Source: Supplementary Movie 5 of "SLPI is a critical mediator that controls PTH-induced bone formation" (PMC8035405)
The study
The authors ask how bone-forming osteoblasts and bone-resorbing osteoclasts are coordinated during parathyroid hormone treatment in mice, and what the secreted protease inhibitor SLPI does in this. Part of the work uses cocultures of the two cell types in a dish.

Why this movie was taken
It is the control (mock) condition of a live coculture experiment; a companion movie shows Slpi-overexpressing cells. MC3T3-E1 cells, a mouse osteoblastic line, express EGFP (green) and carry the empty vector. They share a collagen gel-coated glass-bottom dish with primary mouse osteoclasts grown from bone marrow, which express TRAP-tdTomato (red). For their measurements the authors left out small red objects, to exclude mononuclear red cells, and small green objects, to exclude vesicles. Single-panel confocal time-lapse, filmed after 3 days of coculture. The printed clock runs from 0 min to 240 min; playback 1,440×. Scale bar 50 µm. White arrowheads are the authors' marks for direct osteoblast–osteoclast contact.

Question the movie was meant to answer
How do control osteoblastic cells and osteoclasts behave when they meet, and how long does each contact last?

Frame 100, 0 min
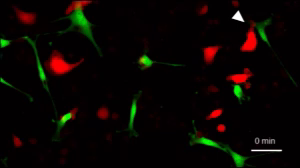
Two lineages that remodel bone share this collagen gel: EGFP-expressing MC3T3-E1 osteoblastic cells, which belong to the matrix-building lineage, and primary osteoclasts, whose TRAP-tdTomato reports osteoclast differentiation. In bone, osteoblast-lineage cells support osteoclast formation through RANKL and M-CSF, while osteoclasts resorb matrix and send signals back. Some of this exchange is secreted, and some requires membranes to touch; intravital imaging has shown direct contacts between the two cell types in living bone. These control cells carry an empty vector, so the movie sets the baseline for how contacts form and how long they last without added SLPI. The reporters show cell bodies and processes, not signalling or resorption.

After three days together, the cells are sparse and contact is already under way. The osteoblastic cells are mostly spindle-shaped with long, thin processes, as expected of adherent, probably migratory cells, though one near the centre is rounded with a single extension. The larger osteoclasts are compact or tapered; the small, round TRAP-positive cells are probably mononuclear. At the arrowhead, an osteoclast reaches an osteoblastic cell through a narrow protrusion. Several other pairs abut or overlap, including one just below it, but overlap in a single view cannot prove membrane contact, and the age of these contacts is unknown.

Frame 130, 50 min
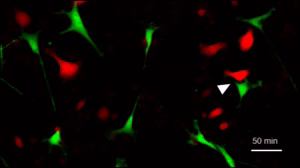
Contacts here turn over at different rates, probably as protrusive and contractile forces compete with adhesion. At the first marked pair, the osteoclast withdraws its narrow protrusion within about 10-20 min and becomes oval. The osteoblastic cell body also shifts, by almost 20 µm, so both cells contribute to the gap. The pair below, which the first note listed only as abutting, is now marked by the authors as direct contact and stays apposed throughout, so it has lasted at least 50 min. Its osteoblastic cell spreads and extends side processes while the osteoclast stays against it, so contact does not halt remodelling of cell shape.

Elsewhere, the large osteoclast repolarises: it retracts its old extension, spreads a broad edge on one side and draws out a tail opposite, probably by actin-driven protrusion and rear contraction. The rounded osteoblastic cell near the centre elongates and moves away, with TRAP signal still alongside. At lower left, a small, probably mononuclear TRAP-positive cell leaves an osteoblastic cell while another TRAP-positive object remains at its tip. Osteoblastic cells also adhere to each other: at upper left, thin processes join three of them in a chain from the start, and one link thins almost to nothing by 50 min.

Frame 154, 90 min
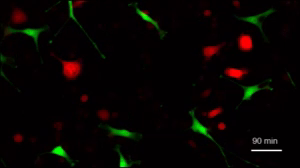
The second marked contact now breaks, and both cells contribute. At 60 min they are still within about 2 µm of each other; by 70 min the gap is about 15 µm. Between 50 and 70 min the osteoblastic cell body moves off by about 10 µm and spreads to the opposite side, while the osteoclast pulls in the corner that faced it and shifts a similar distance away. A thin osteoblastic process still reaches toward the osteoclast, and the authors' mark persists until about 70 min, so contact was probably reduced to this process before ending, for a total of roughly 60-70 min. By 90 min the process still runs beneath the compact osteoclast, but with a visible gap. It could be a retraction fibre left by the moving cell or an active protrusion.

Small, probably mononuclear TRAP-positive cells also lose osteoblastic neighbours. At lower left, the one at the osteoblastic cell's tip appears about 20 µm away between 70 and 80 min while the osteoblastic cell barely shifts, so here the TRAP-positive cell leaves, if it is the same one. At lower right another pair moves apart. Other osteoblastic cells retract long processes and extend along new axes, probably by actomyosin contraction and renewed protrusion. The upper-central one does so with TRAP signal still beside it, so not every association dissolves as the cell repolarises.

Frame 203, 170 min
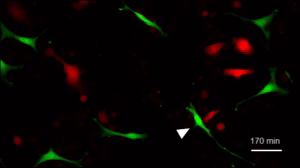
A new contact forms, and the osteoblastic cell does most of the approaching. Until about 140 min it is triangular and separated by a gap from a small, spindle-shaped osteoclast. By 150 min it has narrowed, probably as actomyosin contraction pulls in its side process, and its body has shifted toward the osteoclast, which has barely moved. In the last 10 min the osteoclast's near tip also shifts a few micrometres, and they abut at 170 min, when the authors mark contact. Because the osteoblastic cell was already repolarising beside it, the meeting could be chance rather than attraction.

The second pair does not visibly rejoin. The thin process beneath its osteoclast keeps a fixed tip while fading, and is gone by 170 min, favouring the retraction-fibre reading. The osteoclast flattens into a spindle. The osteoblastic cell also extends a new process that becomes a trailing tail, its tip still anchored as the body leaves.

At upper left, another osteoblastic process stays extended until 140 min, then mostly retracts within 10 min, consistent with sudden loss of adhesion under tension.

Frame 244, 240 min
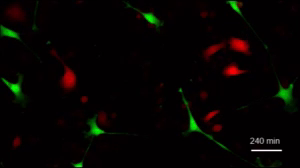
The new contact is brief: by 180 min the osteoblastic cell body has moved away from the small osteoclast, leaving a gap, so the touch lasted roughly 10 min. The osteoclast barely moves, and the pair does not rejoin by 240 min. Such quick release suggests weak or immature adhesion, though a passing encounter would look the same.

Osteoblastic cells also meet each other. At right, the second pair's former osteoblastic partner extends a process toward the thin tail of the cell above; by about 220 min the two seem to join end to end and stay linked while both bodies move apart. A similar link forms at lower left. Cadherin adhesion could hold them, but membrane fusion or signalling cannot be judged.

The right-hand cell's older tail fades to a remnant near its anchored tip, supporting the trailing-tail reading. The second pair's osteoclast pulls in one end and becomes compact. One lower osteoblastic cell shifts its body against a dim TRAP-positive neighbour; the authors do not mark this as contact.

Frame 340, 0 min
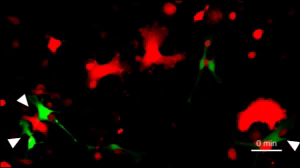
The clock restarts here on a different group of cells: the authors' title card introduces a second mock field, so no cell or contact can be followed across the cut. These osteoclasts are larger and more spread: two extend broad, branched lobes, and a third forms a wide arc. Such size suggests multinucleated cells made by fusion of mononuclear precursors, though nuclei are not visible.

Contact is again under way, now with one osteoclast touching two partners. At lower left, a small, angular osteoclast lies between two osteoblastic cells, and the authors mark both sides. At lower right, the arc-shaped osteoclast abuts a spread osteoblastic cell, the third mark. These contacts predate the recording, so their durations will be minimum values.

Near the upper right, a round, probably mononuclear TRAP-positive cell sits between two EGFP-positive lobes. It may overlie one osteoblastic cell and hide its middle, or separate two; the authors do not mark it.

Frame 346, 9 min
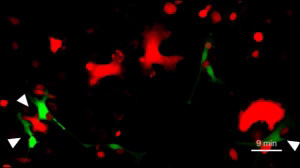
All three marked contacts persist, so each has lasted at least 9 min. The small osteoclast stays between its two osteoblastic partners while both reshape: the upper one draws out a new process away from it, and the lower one's upper end narrows. The arc-shaped osteoclast and its partner barely change.

The unmarked EGFP-positive lobes near the upper right now elongate and move in opposite directions, favouring two osteoblastic cells over one partly hidden cell. The upper one trails a thin process whose tip stays anchored. They could be separating daughters of a recent division, though no division was seen, and the TRAP-positive cell between them could hide a remaining link.

The left large osteoclast pulls in its upper lobe, and TRAP-positive puncta now lie there, possibly blebs or fragments left by retraction. At lower left, the upper osteoblastic partner's long process thins distally, probably as cytoplasm withdraws, leaving a faint strand toward the neighbouring osteoblastic cell.

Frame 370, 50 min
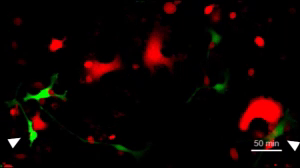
The upper contact of the small osteoclast breaks, mainly because the osteoblastic cell leaves. By 30 min the osteoclast has drawn in its side arm, leaving a pointed tip toward that cell, but its body hardly shifts. The osteoblastic cell body moves about 20 µm away in 40 min as it shortens its old process, sends out new ones on the far side and turns; by 40 min a gap separates them and the mark is gone, so contact lasted at least 30 min. The strand it leaves reaching its neighbour is at most barely joined to its body by 50 min, probably a retraction fibre.

The other two contacts persist for at least 50 min. The lower osteoblastic partner lengthens a branching process while staying attached, so one osteoclast can keep one partner and lose another. The arc-shaped osteoclast extends its lower end over its narrowing partner, increasing their overlap.

The upper-right osteoblastic cells separate further. The anchored tail now bends toward the lower cell, which is joined to it by a thin thread, while a faint strand still leads up to the upper cell; the lower cell probably pulls the upper cell's tail sideways. The left large osteoclast re-extends an arm where the puncta lay, suggesting active edge remodelling rather than lasting fragmentation.

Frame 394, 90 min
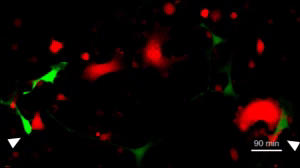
The two remaining marked contacts hold, reaching at least 90 min, while the cells keep reshaping. The small osteoclast's lower partner pulls in its lowest tip and shortens, and their shared border narrows; by 90 min they barely touch, so this contact may be near release. The arc-shaped osteoclast shortens its free arm and develops an irregular edge there, probably by local protrusion and retraction, while its partner narrows against the other arm.

The small osteoclast's former upper partner becomes migratory. It broadens a thin leading edge, probably a lamellipodium, then between 80 and 90 min withdraws its side process and becomes a spindle. The small, probably mononuclear TRAP-positive cell beside that process stays behind.

The long strand is now clear of the upper partner but remains joined to the lower-central osteoblastic cell and straightens as that cell moves away. It may therefore combine the upper partner's retraction fibre with the lower cell's own trailing process. The left large osteoclast becomes a smooth bar, and one round TRAP-positive body separates from it, perhaps an overlying mononuclear cell.

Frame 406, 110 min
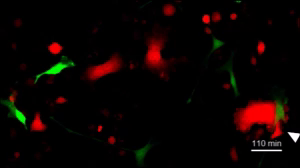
The lower contact of the small osteoclast now ends, with the osteoblastic cell again doing the leaving. By 100 min its body has tapered and pulled away by a few micrometres, although the authors still mark contact, perhaps through a barely visible thread. By 110 min the mark is gone and the gap is wider, so contact lasted at least about 100 min. The osteoblastic cell broadens on the far side and leaves a short tail pointing back, as expected of front protrusion with rear retraction. The osteoclast hardly moves.

The arc-shaped osteoclast keeps its contact, now at least 110 min, even as its body thickens and its partner shifts upward along its edge, trailing a thin tail. Sliding without separation suggests that the adhesions are renewed.

At upper right, the kinked tail comes free of the lower osteoblastic cell by 100 min and straightens between the upper cell and its anchored tip. This suggests that the tail is under tension and that the lower cell had been holding it sideways.

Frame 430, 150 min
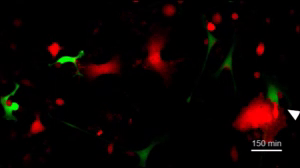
The small osteoclast's former upper partner now crosses the gap toward the left large osteoclast in two steps. Until 130 min it stretches, as its front breaks into finger-like protrusions and its tail stays extended; by 140 min most of the tail is gone and the body has shifted forward, consistent with rear adhesions releasing under tension. The front forks, and by 150 min one branch reaches TRAP-positive puncta at the osteoclast's tip. This may be an encounter beginning, but the authors do not mark contact.

The arc-shaped osteoclast keeps its partner for at least 150 min, yet the interface shrinks: the osteoblastic cell moves upward until only its lower end meets a narrow TRAP-positive arm. It leaves a thin tail whose line crosses the osteoclast and reappears beyond the opposite edge. The osteoclast meanwhile spreads a thin sheet into its former concavity, so it remodels strongly during contact.

The former lower partner rounds its bright body while a broad lobe stays spread and sends up a new process; two overlapping cells are possible. The long strand dims unevenly but still reaches the lower-central cell, so it is a thin, persistent fibre rather than a fragment.

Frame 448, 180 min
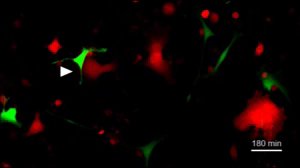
The left large osteoclast now gains a partner, and both cells contribute. As the osteoblastic cell's body shifts toward it, the osteoclast swells its near end against that cell and narrows its far end, probably by redistributing cytoplasm as its cortex contracts there. The authors mark contact at 170 min and it holds at 180 min. The osteoblastic cell extends one process along the osteoclast's upper edge and another down its near side, while a thin tail still points back.

The arc-shaped osteoclast loses body contact with its long-lived partner. Its narrow arm shortens into a bright knob by 160 min and merges into the body, while the osteoblastic cell moves away. A gap of several micrometres is already open at 170 min, the last marked time, so contact lasted at least about 160-170 min. The thin tail still crosses over or under the osteoclast at 180 min, so the two may not be fully separated. The knob could instead be an overlying mononuclear cell; fusion cannot be judged.

The small osteoclast's former lower partner withdraws its upper process as its rounded part and lobe become one compact shape, favouring a single cell. At upper right, the lower osteoblastic cell catches its neighbour's anchored tail again and bends it.

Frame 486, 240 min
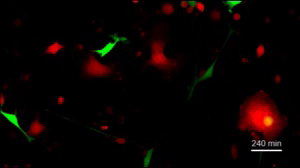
The left osteoclast loses its new partner, mainly because the osteoblastic cell leaves. From 180 to 200 min that cell spreads a ruffled front away from the osteoclast while one process stays along the osteoclast's side; by 210 min this process has largely withdrawn, probably as its adhesions release. By 220 min, when the mark disappears, a gap of about 10 µm is open, so contact lasted roughly 40-50 min. The osteoclast draws in its far arm and becomes compact.

The arc-shaped osteoclast's former partner returns along its own thin tail, which still crosses the osteoclast. It moves off until 220 min and narrows into a spindle, then its body shifts about 30 µm back by 230 min, reaching the osteoclast's edge. At 240 min a round EGFP-positive body about 15 µm wide overlaps the osteoclast close to the tail's line. Such speed suggests that its front let go and the taut tail recoiled. Rounding could also mean detachment or entry into mitosis; engulfment or fusion cannot be judged, and the authors mark no contact.

The small osteoclast's former lower partner also stretches back until its tip lies against or just beside that osteoclast from about 210 min. Release therefore does not prevent re-encounter, though attraction remains unproven.

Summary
Osteoblast-lineage cells and osteoclasts can exchange signals by secretion and by membrane contact. In this control coculture, contacts are repeatedly made and lost as both cell types reshape, probably through competition between adhesion and actomyosin-driven movement.

In the first field, one contact ends within 10-20 min as the osteoclast withdraws a protrusion and the osteoblastic cell also shifts. A second pair separates after about 60-70 min, each cell moving about 10 µm, and a new contact at 170 min is gone by 180 min. In the second field, a small osteoclast loses its two osteoblastic partners separately, after at least 30 and about 100 min. The arc-shaped osteoclast keeps its partner for at least about 160-170 min while both remodel; a thin osteoblastic tail still crosses it afterwards, and the cell returns along that line. Another osteoblastic cell migrates to the left osteoclast, touches it for roughly 40-50 min from about 170 min, then leaves.

Osteoblastic cells mostly elongate, turn and travel, leaving thin trailing processes. Osteoclasts change shape but move less. Signalling, bone resorption and bone formation are not reported.

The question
The movie answers this partly. Control cells meet, deform against each other and separate; all seven marked contacts end before filming stops. The osteoblastic cell does most of the leaving in five; in the first two, both cells contribute.

Only two contacts begin in view, lasting roughly 10 and 40-50 min. The other five, already present at the start, give minimum durations from about 10 to 170 min. The 0 and 170 min frames of the first field show an existing and a new contact; the 9, 110 and 240 min frames of the second show persistence and loss. Contact rests on overlap and the authors' marks. In the companion Slpi-overexpressing movie, three contacts are still marked when filming stops, one of them from the start. That fits longer contact, but these are few, selected cells.

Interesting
1. One osteoclast releases two partners at different times while its own body hardly moves, so contact duration may be set by each interface or by osteoblastic motility rather than by the osteoclast's overall state. Confidence is moderate, from one cell. Tracking many multi-partner osteoclasts while inhibiting myosin or candidate adhesion molecules in one lineage would test this.

2. After 220 min, the arc-shaped osteoclast's former partner moves back along a tail it had left across the osteoclast, and at 240 min a round EGFP-positive body overlaps it. Elastic recoil is likely; rounding for mitosis, engulfment or fusion remain possible. Confidence in the tail and the overlap is high, but low in what becomes of the cell. Fast z-stacks with membrane and nuclear markers, and longer filming, would separate these.

3. Departing osteoblastic cells leave long strands with anchored tips. One persists to the end of filming, still joined to a second cell, and at upper right a neighbouring cell hooks another's tail and later extends toward its anchored tip. They are probably retraction fibres, which in other migrating cells can carry signal-releasing vesicles [PMC9786993], and might leave membrane or guidance cues. I am fairly confident of the first, while the second is a guess. Imaging membrane and integrin markers, then comparing paths of cells meeting strands or bare gel, would test both.

